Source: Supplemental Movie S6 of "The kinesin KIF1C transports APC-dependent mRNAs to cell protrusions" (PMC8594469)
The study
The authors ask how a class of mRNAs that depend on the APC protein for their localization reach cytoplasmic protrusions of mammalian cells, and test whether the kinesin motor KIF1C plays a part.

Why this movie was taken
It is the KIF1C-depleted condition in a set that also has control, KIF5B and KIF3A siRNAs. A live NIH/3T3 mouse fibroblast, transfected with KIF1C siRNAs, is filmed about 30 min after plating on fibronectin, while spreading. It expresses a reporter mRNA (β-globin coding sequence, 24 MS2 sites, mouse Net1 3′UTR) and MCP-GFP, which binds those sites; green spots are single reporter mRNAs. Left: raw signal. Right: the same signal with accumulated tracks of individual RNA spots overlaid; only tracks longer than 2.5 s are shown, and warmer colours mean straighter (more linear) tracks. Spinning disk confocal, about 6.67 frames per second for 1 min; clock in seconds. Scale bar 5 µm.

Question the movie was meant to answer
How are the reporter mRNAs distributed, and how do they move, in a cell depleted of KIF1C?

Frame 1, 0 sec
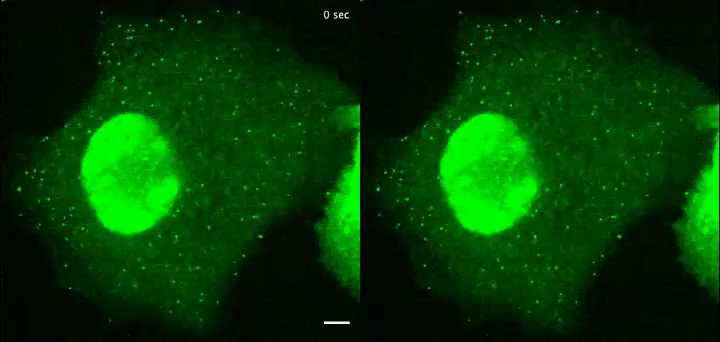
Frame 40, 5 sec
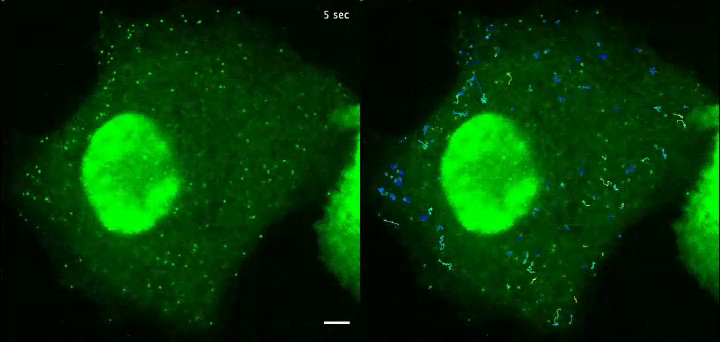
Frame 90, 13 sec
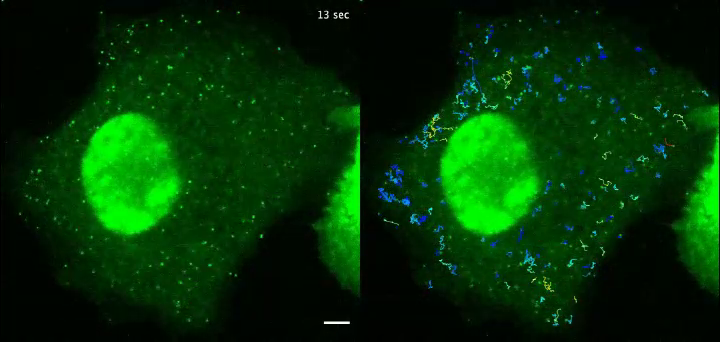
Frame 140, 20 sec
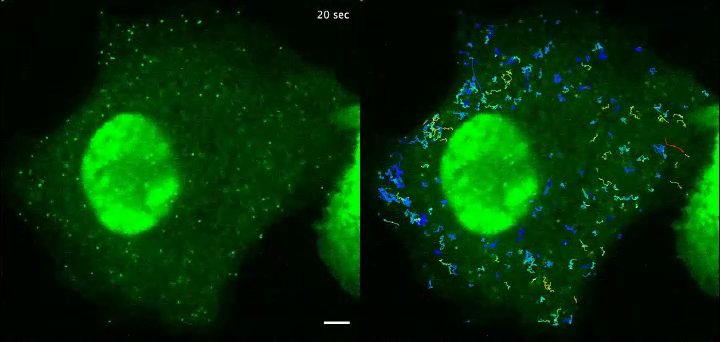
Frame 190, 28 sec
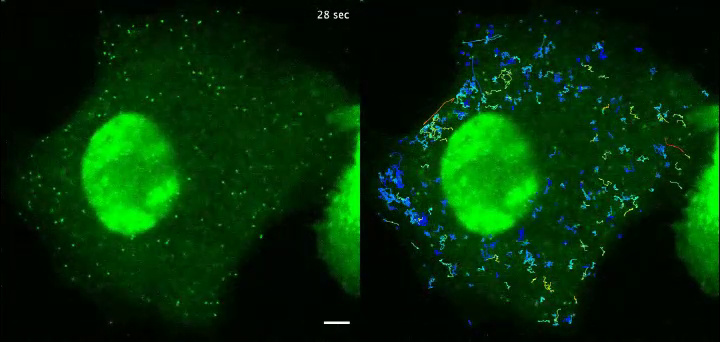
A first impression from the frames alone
Residual outward runs coexist with no peripheral enrichment. The mRNAs remain scattered for the whole minute and no edge gains a dense cluster, yet several make fast directed runs, some into the outer corner. In the earlier comparison about 40% of mRNAs lay within 5 µm of the edge, matching the 40% of cytoplasm there, against 59% in 35% of the cytoplasm in the control cell. Runs fell only about twofold. A near-complete loss of enrichment with a partial loss of runs suggests that the steady state depends on the balance or direction of runs, on run frequency over hours, or on a KIF1C role other than movement, such as tethering to tips.

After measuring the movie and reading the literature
Depleted cell: scattered mRNAs, few directed runs remain
In the one filmed cell depleted of the motor KIF1C, messenger RNAs are spread evenly and a handful still make fast directed runs, fewer than in the control cell; the film cannot tell whether lost transport alone, or also lost tethering, keeps them from piling up at the edge.

What cannot be tested comes first. No rescue, motor-dead KIF1C, second depleted cell or polarity marker is available, so the proposed causes remain inference.

Net1-reporter mRNAs normally collect at the margin of a spreading fibroblast. In 1 of 1 KIF1C-depleted cell they do not: 38% of spots lie within 5 µm of the free edge, where 38% of the cytoplasm lies, and no clear gain occurs during the minute. The same measurement finds enrichment in 4 of 4 cells with KIF1C and microtubules intact (1.44-1.84) and little after nocodazole (1.15).

Directed runs persist. Six of ten hand-picked kymographs show convincing diagonals, four heading outward by eye. A strict tracker finds 6 runs in 6503 tracked seconds, against 32 in 9641 in the control and 1 in 8078 after nocodazole. That is 3.6-fold fewer than control, but the tracker holds only three of the six kymograph runs. Adding the other three makes it 2.4-fold, like the paper's cells (about 3.6% to 1.5%, my reading of Fig. 4C). The first reader's 'about twofold' therefore stands as possible. The difference from the KIF5B cell is not significant (p = 0.058, or 0.28 with hand-found runs).

Does losing all enrichment but only some runs require more than transport? The movie cannot tell. Net edgeward drift is 0.77 µm per 1000 s against 4.55 in control. Because a gradient depends exponentially on drift over diffusion, this could give about 1.4-fold against 3.9-fold, so tethering is not required by the first reader's argument. But the KIF5B cell has drift indistinguishable from the KIF1C cell and is still enriched, which speaks against drift alone. With my earlier diffusion values, runs included, the two predicted gradients would have been similar. A changed run direction is not supported either: 3 outward, 1 inward and 2 neither are too few.

Most of this is printed. Fig. 4A is this cell and Fig. 4B-C plot the residual tracks. Fig. 2 and S2 show mRNAs becoming diffuse. Fig. 5 and the Discussion propose a separate clustering or anchoring role, because protrusions with many single mRNAs still lack clusters. Fig. 6 shows KIF1C carrying the mRNA outward. PMC12002053 repeats the knockdown effect in 28-42 cells, and PMC11294625 reports loss of RAB13 mRNA from protrusions in knockout cells. What I did not find is a direction split or a flux model for the residual runs. Mine rests on one cell per condition and six runs, and is a lead only.

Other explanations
1. KIF1C also retains mRNAs at tips (the paper's own proposal). For: at 3 h clusters are lost even in protrusions full of single mRNAs (Fig. 5); the KIF5B cell is enriched at similar drift. Against needing it here: early spots are mainly single molecules, and the drift calculation can flatten the profile. Contributes in this cell: 0.3; untested.
2. Direction bias lost rather than frequency. Loose tracker 15/14 in KIF1C against 36/3 in control, but nocodazole gave 34/39, so mostly mislinks. Strict 3/1 is too few to measure bias. 0.1.
3. All residual runs are tracker errors. Against: 6 of 10 kymographs show diagonals of several µm. For: 6 strict runs against 1 in nocodazole is only p = 0.050. 0.03.
4. Fall exaggerated by dim runs. Partly true: 3 of 6 kymograph runs were missed, and recall at half brightness is 47/60 against 52/60. It cuts 3.6-fold to 2.4-fold but the paper's cells also show a fall.
5. Segmentation or cell shape makes the profile flat. Neighbour and frame border excluded; smFISH PDI agrees. 0.05.
6. Residual motor: leftover KIF1C (Kif1c RNA low but not zero) or another motor. Cannot be separated.

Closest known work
PMC8594469 (source, opened in part): same result in more cells and the same anchoring proposal. Nearest other paper opened, in part: PMC12002053: KIF1C or CNBP knockdown again reduces long/directed tracks (about 5% in control, 28-29 cells) and PDI of a NET1 reporter (35-42 cells); discusses an adaptor switch and anchoring at the periphery. PMC11294625 (opened, passages): KIF1C knockout disrupts RAB13 mRNA in protrusions; its abstract says enrichment is IDR-dependent, supporting a non-motor role. Abstracts only, not opened: PMC10256740 (MBNL rides kinesins and docks to membranes), PMC2585615 (oskar: slight run bias is sufficient), PMC5125753 (bicoid: unbiased transport plus anchoring). Left as new: only a direction split of a few residual runs and a rough drift estimate, from one cell per condition.

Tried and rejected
Loose tracker: nocodazole gave as many runs, so its counts and apparent loss of outward bias were discarded. Net >=4 µm setting: only 1 KIF1C run left, too insensitive. Full-brightness injection was too kind; repeated with dim spots. My first claims that runs fell 3.6-fold 'rather than twofold', and that a drop in flux is enough, are withdrawn: hand-found runs bring the fall to 2.4-fold, and the KIF5B cell speaks against drift alone. Edge gain over time, 34% to 40%, is near sampling scatter. Movies S3, S4, S9, S10 not opened.

